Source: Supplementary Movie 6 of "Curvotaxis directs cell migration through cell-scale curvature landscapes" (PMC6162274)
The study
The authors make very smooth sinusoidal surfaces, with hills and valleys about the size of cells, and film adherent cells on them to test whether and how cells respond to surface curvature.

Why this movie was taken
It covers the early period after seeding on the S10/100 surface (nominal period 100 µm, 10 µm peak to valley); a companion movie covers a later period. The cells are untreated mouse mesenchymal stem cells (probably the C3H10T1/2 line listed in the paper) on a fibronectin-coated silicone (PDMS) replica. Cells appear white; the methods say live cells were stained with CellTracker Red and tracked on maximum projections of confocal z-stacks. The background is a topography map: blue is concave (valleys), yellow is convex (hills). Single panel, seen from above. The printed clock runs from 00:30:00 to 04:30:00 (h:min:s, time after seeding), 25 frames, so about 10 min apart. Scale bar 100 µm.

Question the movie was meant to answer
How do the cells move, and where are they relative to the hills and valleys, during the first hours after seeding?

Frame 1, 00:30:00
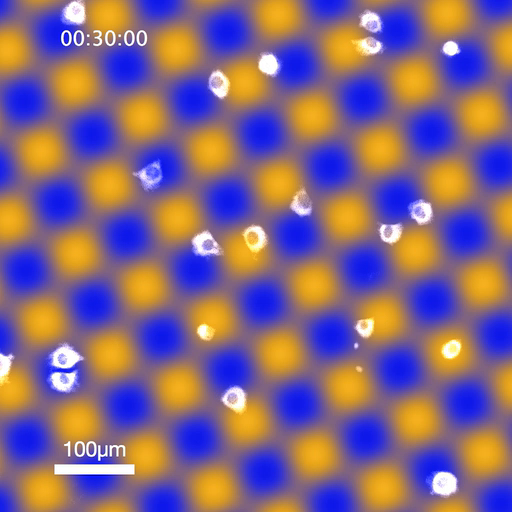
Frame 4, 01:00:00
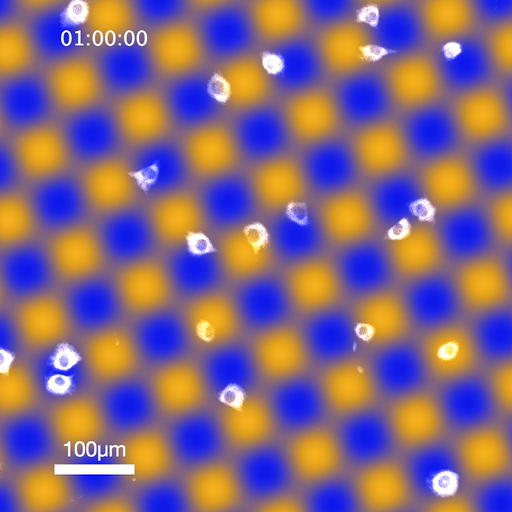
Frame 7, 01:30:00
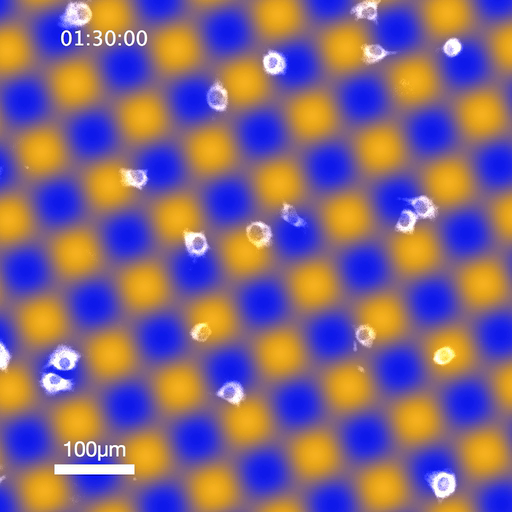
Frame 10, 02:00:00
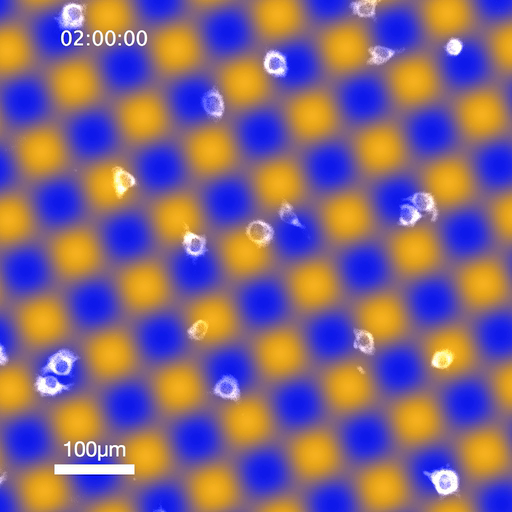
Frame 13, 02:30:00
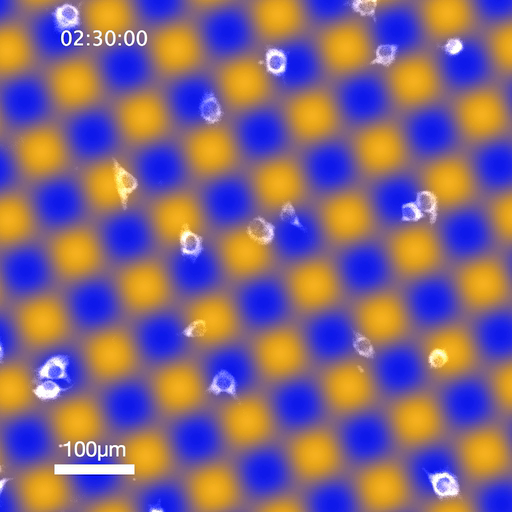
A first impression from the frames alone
The cells that start nearest a valley centre leave it, while slope cells arrive: exchange rather than one-way inflow. Seen: the pair and the future climber begin within about 20 µm of a valley centre, and all three nuclei move outward; the climber leaves that valley altogether. At least five cells that begin roughly 35-50 µm away end within about 25 µm of a centre (estimated). The modest mean shift in the summary therefore hides an exchange. Inference: landing in a valley may give no retention while a cell is barely spread, and retention may begin only once the cytoskeleton is tensioned, so history would matter. Regression to the mean predicts the same pattern and is the leading alternative.

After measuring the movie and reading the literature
Early valley cells drift out as chance predicts
Soon after seeding, all four cells that landed near a valley centre moved outward while ten of fifteen others moved inward, but the outward movement is no larger than the same tracks turned in random directions would give, so no special early state is needed to explain it.

The first reader saw cells nearest valley centres leaving while slope cells came in, and asked whether an early valley fails to hold a cell. The needed tests were a random-movement null (run), an early-late comparison (run, mixed), and a flat control with more fields (not available).

I followed 19 cells on a lattice fitted to the colour map. The movement is real: 4 of 4 cells starting within 22.5 µm of a centre moved out, by 8-24 µm, and crops show it for the pair and the climber. Two of the four are touching neighbours. Stage drift is excluded by a round cell that moved 1 µm in four hours. Of 15 cells starting farther out, 10 moved in and 6 ended within 25 µm, but 4 moved clearly outward. 'Exchange' is fair for the valley cells and selective for the slopes.

A cell near a centre has almost nowhere to go but out. With each track turned at random about its start, the four valley cells should move out 15.6 µm; they moved 16.5 (P=0.59; nuclei P=0.16). That half of the exchange is what undirected movement gives. Slope cells came in 10.8 µm where 2.6 was expected (P=0.006; nuclei 0.015), though a shifted-lattice null gives only P=0.04-0.08. This agrees with the paper's inward bias; the cause is not tested here.

Does holding begin later? In the 16-hour movie, 8 valley starters also matched chance (P=0.53), and 7 slope starters came in (P=0.004). Comparing movies directly over matched time, early valley cells go outward more at cut-offs of 25.5-30 µm (P=0.03-0.05), but not at 22.5 µm (P=0.24) and not for nuclei (P=0.095-0.20); exits of 3/4 against 2/8 give P=0.22. Late cells within 15 µm moved more slowly. These hints favour the first reader and are too weak to carry the claim. A test of holding after arrival was positive for centroids and lost for nuclei. Tension was not filmed.

The paper already says early cells are random and explore freely, and stabilise later; Fig. 3k and 3i plot single traces, and Fig. 7 draws a biased random walk. The nearest other papers opened differ in cell type or scale. Left as new are a split by start position and a null, which give an ordinary answer.

Verdict: observation partly confirmed; history-dependent retention not supported, and with four early valley cells not excluded.

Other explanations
1. No retention early, retention later, so history or tension matters (about 12%). For: direct early-minus-late comparison over a matched 160 min, each corrected for its own null, gives more outward movement early by 6.8-7.7 µm at cut-offs of 25.5-30 µm (P=0.049, 0.032, centroids). Late valley starters at those cut-offs are near-retained (P=0.079, 0.051). Against: at 22.5 µm the difference is 3.0 µm (P=0.24), and nuclei give P=0.095-0.20 at every cut-off; no correction was made for several cut-offs. Exits beyond 22.5 µm over matched time: 3/4 early, 2/8 late, Fisher P=0.22 (nuclei 3/4 and 3/10, P=0.24); the unmatched 4/4 against 2/8 gives 0.06. Tension, actin and history of one cell were not measured.
2. Cells that arrive are held though residents are not (about 4%). For: six arrivers stay nearer than the rotated null (12.6 against 22.5 µm, P=0.0005). Against: nuclei P=0.30, and entry selects cells already heading inward.
3. Neighbour contact pushes the pair out (about 4%, untested; they sit on opposite sides of one valley at frame 1). It does not explain the climber or Q.
4. Stage drift or moving map: rejected (cell E; map stable; subtracting mean motion leaves 4 of 4 residents moving out by 6-29 µm by centroid). The surface was imaged at the end of acquisition, so a fixed map offset is not excluded.

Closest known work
Nearest is the source paper PMC6162274 (opened): same movie, random early and stabilised late; left as new here are only the split by starting position and the random-direction null, and these give an ordinary result. PMC12137650 (opened passages): persistent random walk plus curvature bias for T cells on grooves; same idea, different cells and geometry. PMC5323878 (opened passages): human mesenchymal stem cells move faster in concave pits of 250-750 µm, and it cites cells migrating out of concave pits; different scale. PMC5511597 and PMC9984480: abstracts only.

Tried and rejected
Field drift. Retention after entry: significant for centroids, lost for nuclei, biased by conditioning on entry. Change against start distance: slope -0.94 (P=0.028-0.029, so steeper than both nulls) for centroids, but -0.90 with P=0.08-0.15 for nuclei; the nulls alone give -0.62 to -0.77. Inward movement per 30 min by distance and time: intervals mostly include zero; some early outer bins are inward and late cells beyond 45 µm go outward; early nuclei at 15-25 µm go outward (-3.0 µm, interval -7.1 to -0.4, 8 cells), which favours the first reader, but centroids do not. Matched early-late comparison and Fisher tests: mixed, reported under rivals. S3/30 movies not comparable. Checks returned no output and were rerun as 10 and 12.

